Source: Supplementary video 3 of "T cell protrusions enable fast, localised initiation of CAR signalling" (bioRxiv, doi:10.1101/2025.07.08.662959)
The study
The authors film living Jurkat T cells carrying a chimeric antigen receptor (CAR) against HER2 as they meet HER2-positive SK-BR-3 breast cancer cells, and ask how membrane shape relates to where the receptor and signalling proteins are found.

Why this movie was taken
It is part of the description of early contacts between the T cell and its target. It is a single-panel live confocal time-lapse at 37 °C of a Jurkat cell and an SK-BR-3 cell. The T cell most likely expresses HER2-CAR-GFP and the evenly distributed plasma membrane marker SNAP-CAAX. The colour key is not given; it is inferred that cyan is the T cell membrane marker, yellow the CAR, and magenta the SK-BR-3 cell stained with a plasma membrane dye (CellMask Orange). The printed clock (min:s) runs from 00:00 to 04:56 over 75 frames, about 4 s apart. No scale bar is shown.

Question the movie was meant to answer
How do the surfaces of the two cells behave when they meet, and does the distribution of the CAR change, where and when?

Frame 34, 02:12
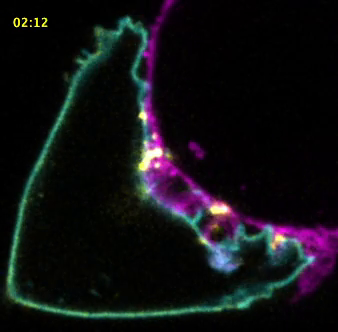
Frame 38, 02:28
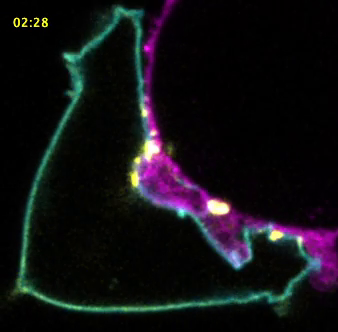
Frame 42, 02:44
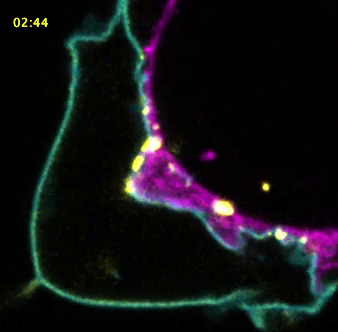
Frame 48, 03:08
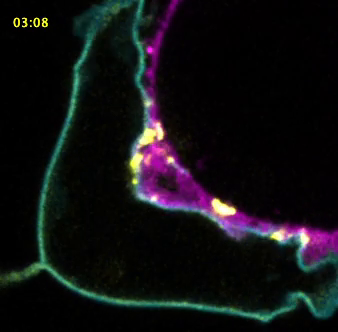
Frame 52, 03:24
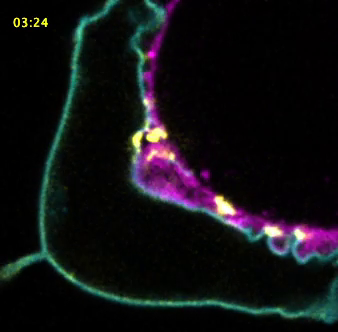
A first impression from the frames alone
CAR collects at the rims of target-filled cups of different sizes and leaves their linings CAR-poor. Seen: the large pocket is bounded by intense CAR clusters at its upper neck and at the former finger tip, while its floor stays CAR-poor apart from brief spots. From about frame 51, small cups around single target lobes repeat the layout, with CAR at the mouth and little in the bowl. The layout therefore recurs at more than one size. The upper side wall is an exception: it carries a CAR band at frames 45-47, which then breaks up and moves to the neck. Inference: the rims may be where membranes are pinched closest, forming a CAR seal around target protrusions, with bulky glycoproteins or fluid left inside. HER2 concentrated at the bases of target protrusions, or actin sweeping clusters to the rim, would look similar. A sealed pocket could also confine secreted molecules.

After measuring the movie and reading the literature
CAR clusters sit beside target-filled hollows
In one cell pair, where tumour-cell lobes push hollows into a CAR T cell, the receptor piles up next to the hollows at contacts with the tumour cell's main surface and stays near resting level along most of the linings, which looks more like leftover fingertip contacts than a sealing ring.

What could not be tested comes first: with one plane and no HER2, spacing or fluid marker, neither a sealing ring nor the cause of the pattern can be decided. Everything below is one cell pair, with clipped clusters.

A CAR T cell meeting a breast cancer cell does not lie flat. Target lobes press into it and T-cell fingers reach between them. The first reader saw CAR at the mouths of the hollows and proposed a seal.

The uneven layout is real but limited. The large pocket's floor has a CAR/membrane-marker ratio of 0.85 of the rear membrane, and the small cups 0.76 in frames 51-58; the same measure reads 4-6 on the upper wall in frames 38-50, then about 1 by frame 54. Linings are thus unenriched rather than emptied; the wall is an exception, and after frame 62 up to 24% of the cup region is bright. CAR rises where the target's body is nearer (negative rho in 41 of 42 frames), but only 25 of 42 pass a shift null.

'Rim' needs changing. Of three mouth clusters tracked, one lay clearly off the T-cell outline, 2.4 um from its interior in frame 34 and 1.2 um in frame 52, with target dye between; the T-cell membrane later neared it. The authors' own panel shows this gap. All three were present before their hollow took smooth form: by frame 24 for the pocket, frames 33 and 38 for cups seen at 50-54. Only one is seen to begin on a T-cell finger; another began in a notch already holding target signal. The upper-neck cluster was not tracked.

By eye, 3 of 5 other movies show CAR at tips with CAR-low arches between. One arch in video 9 formed with a CAR lacking signalling domains. CD45 readings disagreed between movies and support nothing.

The best reading is leftover fingertip or fold contacts in an interdigitated synapse (about 60%). Uneven HER2 may contribute, and clusters may be swept to the upper neck. A closed ring is unlikely (about 7%).

The paper reports the general rule, CAR enriched at protrusion contacts, and uses this movie for target projections; passages read do not discuss rims or linings. Electron microscopy of killer cells already described early synapses touching only at projection tips. What is left is the live order of events in one cell, and whether the off-outline cluster is detached CAR-bearing membrane, given reports of CAR passing to tumour cells. A volumetric recording would decide it.

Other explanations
(a) Closed CAR ring sealing the pocket, about 7%; untested in 3D. For: clusters at both sides of mouths in section. Against: 1 of 3 tracked clusters lay 1-2.4 um off the T-cell membrane with target dye between for over 80 s.
(b) HER2 or adhesion sparse on lobes and dense on the body, about 30% as a contributor; HER2 not imaged. For: bowls touch magenta at optical resolution without gaining CAR. Against: the first target projection (frames 9-17) and the upper wall gained CAR strongly.
(c) Sweep of clusters to the neck, about 30% for the upper neck only; actin not imaged, neck not tracked. For: wall band breaks after frame 47 and bright material is at the neck by frame 54. Against: focus or out-of-plane movement could also remove the band.
(d) Detached CAR-bearing membrane or CAR transferred to the target, about 25% for the tip cluster and the spots beyond the target edge in frames 66-75. For: off the T-cell outline in plane from frame 34. Against: single plane; continuous with the T cell earlier.
(e) Rim is chance arrangement of clusters along the interface, about 15%: few hollows, 3 tracked clusters, and 17 of 42 frames within the shift null.
(f) Display artefact, <5%: clipping inflates cluster size and whiteness, not positions or lining values.
Contributors overlap, so these do not sum to 100%.

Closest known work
Nearest opened: PMC3936284 (passages): EM of killer T cells; early synapses are interdigitated, touch only at projection tips, TCR there would look like microclusters, later flattening. Same geometry; TCR not CAR, fixed, no receptor imaging around target-filled hollows. Left as new: only the live sequence in one CAR T cell, with CAR clusters present before the hollows smooth out and one cluster temporarily off the T-cell outline.
PMC13187322 (opened, passages): published version of this study; CAR enriched at protrusion contacts; no rim versus lining in passages read.
PMC10036606 (opened, passages): microvillar close contacts exclude glycocalyx and CD45 on bilayers; no target topography.
PMC10749292 (opened, passages): CAR and T-cell membrane move to tumour cells independent of CAR signalling; cocultures mostly overnight, no pockets.
PMC5821895, PMC8222282 (abstract only): TCR-CD45 segregation in engaged microvilli; CD45 pre-exclusion at tips.
PMC6128830 (abstract only): T-cell microvilli particles left on target cells.

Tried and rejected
Unmixed maps under saturation cannot tell whether white clusters truly contain CAAX or target dye; not used. Touch-fraction and CD45 comparison in videos 7-9: intracellular CAR is counted in video 9 and colour mixing affects bright pixels; CD45 came out lower in CAR-high pixels in video 9 and higher or equal in video 8, so no CD45 claim. Closest gap bin (<12 px) had too few points in most frames. Raw bowl medians in a check are not comparable with the rear value; replaced by the ridge profile in a check. Not testable: curvature as cause, HER2 density, membrane spacing, fluid seal, 3D rings. Searches for topographical interfaces and dendritic-cell foci gave nothing closer; a search for the CAR hyper-stabilisation paper did not find it.

